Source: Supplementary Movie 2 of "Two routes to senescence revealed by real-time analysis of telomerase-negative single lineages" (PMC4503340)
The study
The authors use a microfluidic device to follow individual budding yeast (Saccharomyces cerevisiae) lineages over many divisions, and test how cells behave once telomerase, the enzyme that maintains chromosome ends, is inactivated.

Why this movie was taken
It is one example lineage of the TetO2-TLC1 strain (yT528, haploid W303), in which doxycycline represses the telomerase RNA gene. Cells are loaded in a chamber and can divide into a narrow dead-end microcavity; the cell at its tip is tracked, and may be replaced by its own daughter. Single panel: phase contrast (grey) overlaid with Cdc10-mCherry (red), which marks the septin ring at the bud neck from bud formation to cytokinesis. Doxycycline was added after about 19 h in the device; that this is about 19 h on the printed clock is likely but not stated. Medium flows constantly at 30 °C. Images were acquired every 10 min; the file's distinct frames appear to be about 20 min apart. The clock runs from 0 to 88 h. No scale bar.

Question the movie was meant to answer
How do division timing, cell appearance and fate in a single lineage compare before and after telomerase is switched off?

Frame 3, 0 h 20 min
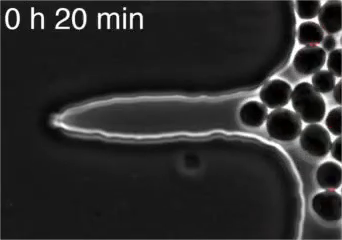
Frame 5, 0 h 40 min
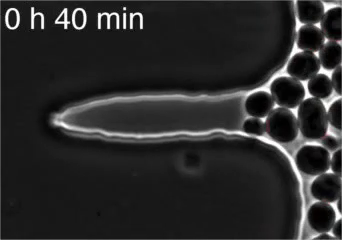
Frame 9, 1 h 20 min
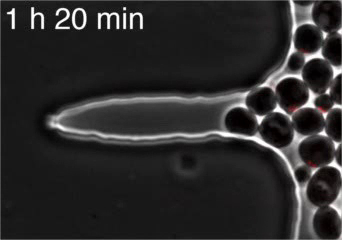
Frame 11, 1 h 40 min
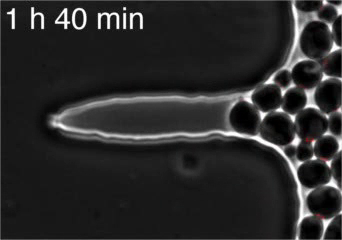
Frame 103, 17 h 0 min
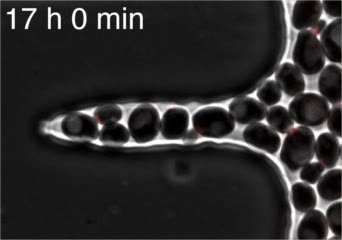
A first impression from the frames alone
A giant, pale, granular cell with strong Cdc10 exists before telomerase is switched off. Frames: at 12 h 30 min a very large chamber cell has pale cytoplasm and small dark granules, with an unusually strong Cdc10 band between it and another large cell. Another large granular cell is at the field edge at 15 h. This resembles nearly all survivors at 88 h, yet precedes the likely doxycycline time of about 19 h. Inference: enlargement, dilution, granules and a heavy septin collar may be a generic result of growth during delayed division, from ageing, spontaneous damage or device stress, rather than specific to telomere loss. It would be an internal control for the late phenotype. The cell is partly outside the field and its history is unseen.

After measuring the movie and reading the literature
One newborn yeast stalled, swelled before telomerase off
In one case, about ten hours before telomerase was switched off, a newborn yeast cell made a bud, did not finish dividing for about four hours or more, swelled to more than twice its size and built an unusually strong septin ring, so part of the senescent look can arise without telomerase being switched off.

Tests first. The claim needs a nuclear or damage marker to name the arrest, the cell's fate, and a rate of such events. None can be had from this movie. Replication in the same strain came out negative: before doxycycline, Movie 3 has 0 of 222 ring detections above four times its median. What follows is one traced case.

The first reader saw a giant pale cell with a heavy septin band at 12 h 30 and thought its history was lost. The cell is real and its history is in the field. It was born in the cavity as a daughter of the tip cell, around frame 44-45, and made its first bud at about 8 h 40. Neighbouring rings lasted 50-60 minutes. This one stayed about 4 h or more while the pair was pushed out of the cavity and then off the field. The mother grew from 718 to about 1,950 px and the bud from 460 to about 1,300; the population median is 714 and the 95th percentile 1,087. The ring rose from 286 to 6,320 units, about seven times the contemporary median, the only such neck in frames 10-113.

Fig. 2b puts doxycycline at 18 h 50 in a matching lineage, so this precedes the switch. The cell was on its first bud, so ageing is not the cause. Growth during a stalled division is the best reading. The trigger is untested. In the rad51-delta movie, one pair held a bright neck for about 2 h before doxycycline and swelled, then released and rebudded: compatible with DNA damage, but only a partial repeat in a repair mutant. The telomerase-positive movie shows no such giant, though it has no fluorescence excitation.

Against a full match with senescent cells: at equal size, late cells carry stronger rings (8,600-14,700), and granule density was no higher than in ordinary neighbours, with a measure that also fails on late cells. The 15 h cell is cut by the frame.

So the interpretation is partly supported. In one cell, enlargement and a strong collar arose before telomerase was switched off; ageing is wrong for it, and device stress is neither shown nor fully excluded. The principle that blocked yeast overgrow and dilute is known (PMC6386581). The paper's plots show essentially normal cycles before doxycycline; backward tracking would omit an ejected branch like this (inference). Counting such cells in uncropped data would decide whether it matters.

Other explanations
Mother ageing: rejected for this cell, on its first bud, 0.02; open for the edge cell.
Failed spindle, chromosome segregation or cytokinesis, or ploidy change: no marker to separate from DNA damage, 0.25.
Residual effect of the TetO2-TLC1 construct on telomerase: fits absence in Movie 1, but Movie 3 has the same strain and shows none; mean cycle 86 against 81 min, 0.12.
Device, phototoxic or imaging stress: neighbours divide normally and Movie 1 has none, but Movie 1 has no fluorescence, so light is not excluded, 0.15.
Doxycycline already present: against Fig. 2b and Methods (12-24 h before switch), 0.02.
Overlapping cells: against continuous outlines and one neck over more than 20 frames, 0.01.

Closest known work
Nearest opened: PMC6386581 (passages; Neurohr 2019): blocked yeast keep growing, become dilute and then cycle slowly, and old cells share this. Same: size in arrest gives senescence-like features. Differs: imposed G1 arrests; here one spontaneous budded stall with a septin reading. 
PMC4503340 (opened; source): same type of arrest with the same marker, after telomerase loss or in mutants. 
PMC13726689 (opened, passages): variable G2/M arrests after DNA breaks or telomere failure; damage induced. 
PMC11630823 and PMC4936065 (abstracts only): arrest after one induced break; early telomerase inactivation. 
Left as new: only the single traced case and its ring course; a search for septin amount in arrested yeast gave nothing matching, which is one search, not proof.

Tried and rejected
Granule counting does not separate late senescent from ordinary cells. Watershed detections at grey 44-48 before f45, and Movie 1 f108, are empty cavity. My earlier reading that one Movie 4 neck lasted f28-47 was wrong: the ring was lost at f36 and a new bud followed. Bright rings at f1 and f9 belong to other cells, not traced. Red channel alone is dominated by phase; red minus mean of green and blue was used. A per-division arrest rate and automatic ring durations were not obtained: cells jump up to 35-40 px per frame.

